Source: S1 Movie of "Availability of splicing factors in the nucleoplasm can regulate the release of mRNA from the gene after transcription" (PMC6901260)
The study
The authors use human U2OS cells carrying an inducible reporter gene to test whether the supply of splicing factors in the nucleus matters for how mRNA leaves the gene after transcription. They film GFP-tagged splicing factors and change their levels or state in several ways, including overexpressing the kinase Clk1, which phosphorylates serines in the RS domain of SR proteins.

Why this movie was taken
It is part of the characterisation of Clk1 overexpression. The cells stably express SRSF7-GFP, an SR splicing factor, from a bacterial artificial chromosome under its own promoter; it normally labels the nucleoplasm and brighter nuclear speckles. They were transfected with RFP-Clk1, and filming began 3 h after transfection. Left panel: RFP-Clk1, shown inverted, so darker means more signal. Right panel: SRSF7-GFP in green. One frame every 10 min, clock in minutes at bottom right (0 to 170 min). No scale bar. The active gene is not marked. The exact reporter line (E3 or E6) is not stated for this movie.

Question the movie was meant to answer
How do the RFP-Clk1 signal and the distribution of SRSF7-GFP in the nucleus behave over time after transfection, and are the two related?

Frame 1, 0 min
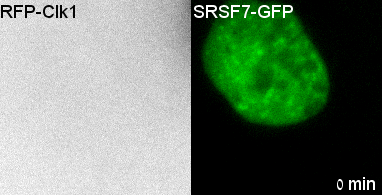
This nucleus stores and deploys SRSF7, an SR splicing factor that shuttles between a dilute nucleoplasmic pool, which serves transcripts as they are made, and nuclear speckles, where factors gather between rounds of use. Phosphorylation of the serines in its RS domain sets that balance. In other work, SRPK kinases in the cytoplasm promote SR protein import, and Clk kinases in the nucleus add further phosphates that loosen SR proteins from speckles, while phosphatases oppose them. Clk1 has its own RS-rich N-terminus and can itself associate with speckles. The experiment tips this balance by making the cell produce extra Clk1, and asks whether SRSF7 leaves its stores as the kinase accumulates.

At this point, 3 h after transfection, the cell has not made detectable RFP-Clk1: no nuclear outline rises above the noise, although kinase below the detection limit could be present. The shading at the far corner lies outside this nucleus and may be a neighbouring cell or uneven background. SRSF7-GFP is in its resting arrangement, with many small, irregular speckles over a substantial nucleoplasmic pool, and almost none in the cytoplasm. The rounded areas that exclude it are probably nucleoli. This is effectively the cell's own baseline.

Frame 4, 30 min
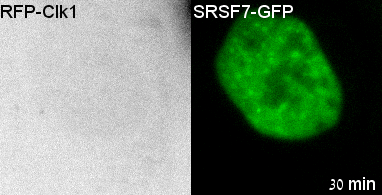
The nucleus is still keeping SRSF7 in its resting balance between speckles and nucleoplasm, because Clk1 has not yet clearly built up. Against the RFP noise there is at most a faint haze where this nucleus lies, too weak to call expression. The plasmid must still be transcribed and its mRNA translated, and the RFP must mature before it fluoresces, so active kinase could precede visible signal.

Speckles remain scattered between the nucleolus-like areas that exclude SRSF7-GFP. Individual speckles shift and vary in brightness, as expected of bodies that continually exchange factors with the nucleoplasm, although small focus changes would look similar. Their contrast may be slightly softer, but not beyond frame-to-frame variation, so I see no release yet.

The corner signal outside this nucleus has deepened, which favours a neighbouring cell over uneven background. That cell may be making RFP-Clk1 earlier, as transfected cells often differ in onset, or drift may be bringing more of it into view.

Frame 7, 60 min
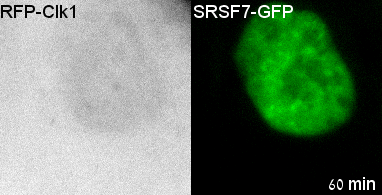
The cell has begun to accumulate RFP-Clk1 in its nucleus: the doubtful haze strengthens between 40 and 50 min, and by 60 min its outline matches the SRSF7-GFP nucleus. GFP bleed-through is unlikely, since SRSF7-GFP was just as bright at 0 min without this outline. The kinase is mostly diffuse, but one weak focus near the nuclear centre recurs at the same nuclear position at 50 and 60 min, so it is a real site of enrichment rather than noise. Nuclear enrichment places Clk1 with its RS-domain substrates.

SRSF7 still occupies speckles, including a persistent one beside the central nucleolus-like area, but many of the finest foci have blurred into the nucleoplasm; roughly half of the distinct ones present up to 30 min are gone. Early phosphorylation by Clk1 could be loosening SRSF7 from these stores, which would need only a little kinase. However, the nucleus has shifted, one flank has dimmed and the nuclear rim has softened too, and defocus of that size could blur the foci just as much. I would call this possible early release, not dispersal.

The corner signal has receded, so its earlier deepening probably reflected movement of a neighbouring cell as much as expression.

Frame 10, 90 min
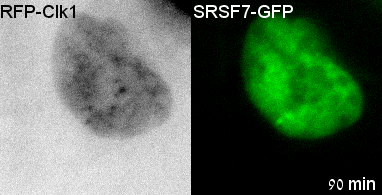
The cell is now producing RFP-Clk1 quickly: the nuclear signal grows about 1.6-fold every 10 min, more than fourfold between 60 and 90 min, with little in the surrounding cytoplasm. Newly made kinase is probably being imported and retained by nuclear partners. It is no longer mostly diffuse. Its patches closely match SRSF7-rich areas along both flanks and the lower nucleus, as expected if its RS-rich N-terminus binds near SR proteins; in other work catalytically inactive Clk1 collects in speckles, whereas the active enzyme dissolves them (PMC2667211). The strongest focus differs: it is the central one seen earlier, lying between the dark pockets of the nucleolus-like region, where SRSF7 is only at the level of its immediate surroundings and forms no matching focus. Its identity is unclear.

SRSF7 keeps losing fine foci while staying nuclear, and the remainder merge into smoother patches. One site goes the other way: a cluster at the lower edge brightens by 70 min and stays bright, with Clk1 enriched there too. The general smoothing fits phosphorylation-driven release as Clk1 accumulates, but the nucleus has changed shape and a blurred flank leaves focus as a contributor.

The deepening corner signal revives expression in a neighbouring cell as an explanation.

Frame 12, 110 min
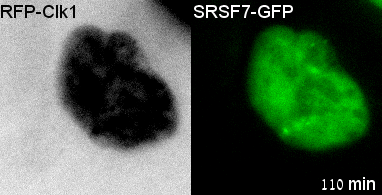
The cell is now flooding its nucleus with Clk1, yet SRSF7 loses little further speckle pattern: the kinase signal at least doubles from 90 to 110 min while the fine contrast of SRSF7 stays about where it was. Most of the SRSF7 that Clk1 can release had probably left its stores already, at much lower kinase levels. At 100 min the kinase first deepens where it was already concentrated: the SRSF7-rich flanks, the central focus and the lower-edge cluster, where both proteins lie together. By 110 min Clk1 signal fills almost the whole nucleus, with only the nucleolus-like area and a few pockets paler. The display is now largely saturated, so I cannot tell whether Clk1 itself has left its foci.

SRSF7 stays nuclear and mostly smooth, except for several small sharp points at the lower edge, beside the nucleolus-like area and in the upper lobe. These are as narrow as the original speckles, which makes defocus a weaker explanation for the smoothness around them and favours real release. They may be residual speckle cores or other binding sites.

SRSF7-GFP now appears in the far corner alongside strong RFP signal, supporting a neighbouring Clk1-expressing cell. The deeper nuclear cleft has no clear cause.

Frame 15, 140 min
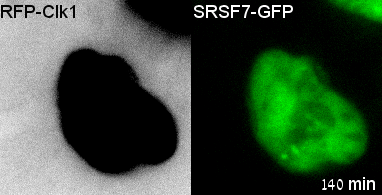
The cell keeps adding Clk1, but SRSF7 still changes little, which strengthens the view that most of the pool this kinase can release had already left the speckles. Clk1 signal fills even the nucleolus-like area by 120 min. This need not mean that Clk1 entered nucleoli, because the display is saturated and light from above and below adds in. The surroundings darken slightly by 140 min, especially toward the neighbour, through low cytoplasmic kinase or glare.

SRSF7 stays nuclear and its total signal holds within about 5%, so it is being redistributed rather than exported or visibly lost. Broad, smooth zones remain around the nucleolus-like area. The string of sharp points at the lower edge shrinks by 130 min to about two compact foci, which persist. They could be kinase-resistant speckle remnants or rounded-up aggregates, and nothing here identifies them as the active gene.

The neighbour, now further in view, combines strong Clk1 with fairly smooth SRSF7. This is weak support, because only its edge is visible and its SRSF7 pattern before Clk1 was never seen. The upper cleft becomes shallower, so it was probably a passing shape change.

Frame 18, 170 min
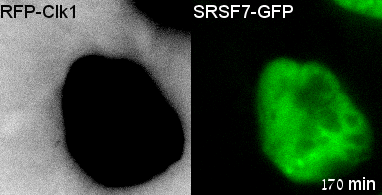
The cell ends the movie with SRSF7 largely released from its speckles but still held in the nucleus, while Clk1 remains abundant. The kinase display is saturated, so only its edges inform: the surroundings keep darkening, which suggests that Clk1 is still rising, through cytoplasmic kinase or glare.

SRSF7 now forms a continuous pool that brightens into broad bands between several SRSF7-poor areas, probably nucleoli, including a small round one on the flank. These exclusions more than double their share of the nuclear section between 140 and 150 min, just as the nucleus rounds out. A change within 10 min favours tilt or a new focal plane over gradual growth, though nucleolar rearrangement remains possible. The two lower-edge foci persist but stand out less by 170 min, so a small fraction of SRSF7 still resists release. They are only a little broader than the original speckles, so the smoothness elsewhere is hard to blame on defocus alone.

Across the movie, the loss of fine SRSF7 foci begins when Clk1 is first faintly detectable and is nearly complete by 90 min, before Clk1 reaches its highest levels. That order fits release by modest amounts of kinase, perhaps including active Clk1 whose RFP had not yet matured. Without a kinase-dead control here, the link remains correlative.

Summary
SRSF7 moves between nuclear speckles, where it is stored, and a nucleoplasmic pool that serves transcripts. Phosphorylation of its RS domain sets the balance; in other work, Clk kinases loosen SR proteins from speckles, and active Clk1 dissolves them (PMC2667211). At 0 min (3 h after transfection) the cell had no detectable RFP-Clk1, and SRSF7 occupied many small speckles over a substantial nucleoplasmic pool. Clk1 emerged between 40 and 50 min and outlined the nucleus by 60 min, when about half of the distinct SRSF7 foci had already blurred away, partly perhaps through focus. From 60 to 90 min Clk1 rose about 1.6-fold every 10 min, in patches closely matching SRSF7-rich areas plus a separate central focus, and SRSF7 lost most of its remaining fine foci while a lower-edge cluster brightened. Clk1 then at least doubled by 110 min and saturated the display by about 120 min, but SRSF7 changed little more, leaving a few sharp points. By 170 min SRSF7 formed a continuous nuclear pool around probably nucleolar exclusions, with two foci still visible at the lower edge.

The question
The movie answers this partly. Clk1 clearly accumulates in the nucleus, from undetectable at 0 min through weak at 60 min to strong at 90 min and saturated by 120 to 140 min. SRSF7 stays nuclear, with total signal nearly constant, but loses most of its speckle pattern, as the 0, 90 and 140 min frames show. The two are related in time and, up to 100 min, in place. The relation is not proportional: SRSF7 foci start to go when Clk1 is barely visible and are mostly gone by 90 min, before the largest Clk1 increase. This fits Clk1 driving release at modest levels. The neighbour's edge, with strong Clk1 and fairly smooth SRSF7, agrees weakly. Causation is not shown: there is one full nucleus, no kinase-dead control and no phosphorylation readout. Defocus could account for some of the early softening, and saturation prevents a late dose comparison.

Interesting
First, a few compact SRSF7 foci at the lower edge outlast the general dispersal (140 and 170 min). Their cluster brightened at 70 min, while foci elsewhere were fading, and Clk1 was enriched there too. They could be resistant speckle cores, aggregates or other binding sites. I am fairly sure they persist, but not what they are. Co-imaging SON or SRRM2, labelling the reporter gene and photobleaching the foci would separate these.

Second, Clk1 forms a central focus (weak at 50 to 60 min, strong at 90 min) between nucleolus-like pockets, with no matching SRSF7 focus: SRSF7 there is neither enriched nor clearly depleted. It could be a nucleolus-associated site or a Clk1 assembly that does not recruit SRSF7. I am confident of the focus, not of its nucleolar association. Z-stacks with a nucleolar marker, and Clk1 lacking its N-terminus, would test this.

Third, SRSF7-poor areas more than double their share of the nuclear section between 140 and 150 min. High Clk1 might remodel nucleoli, but the jump coincides with a change in nuclear shape, so rotation or focus is more likely and confidence is low. Three-dimensional imaging of fibrillarin and nucleophosmin, with active, kinase-dead and inhibited Clk1, would decide.

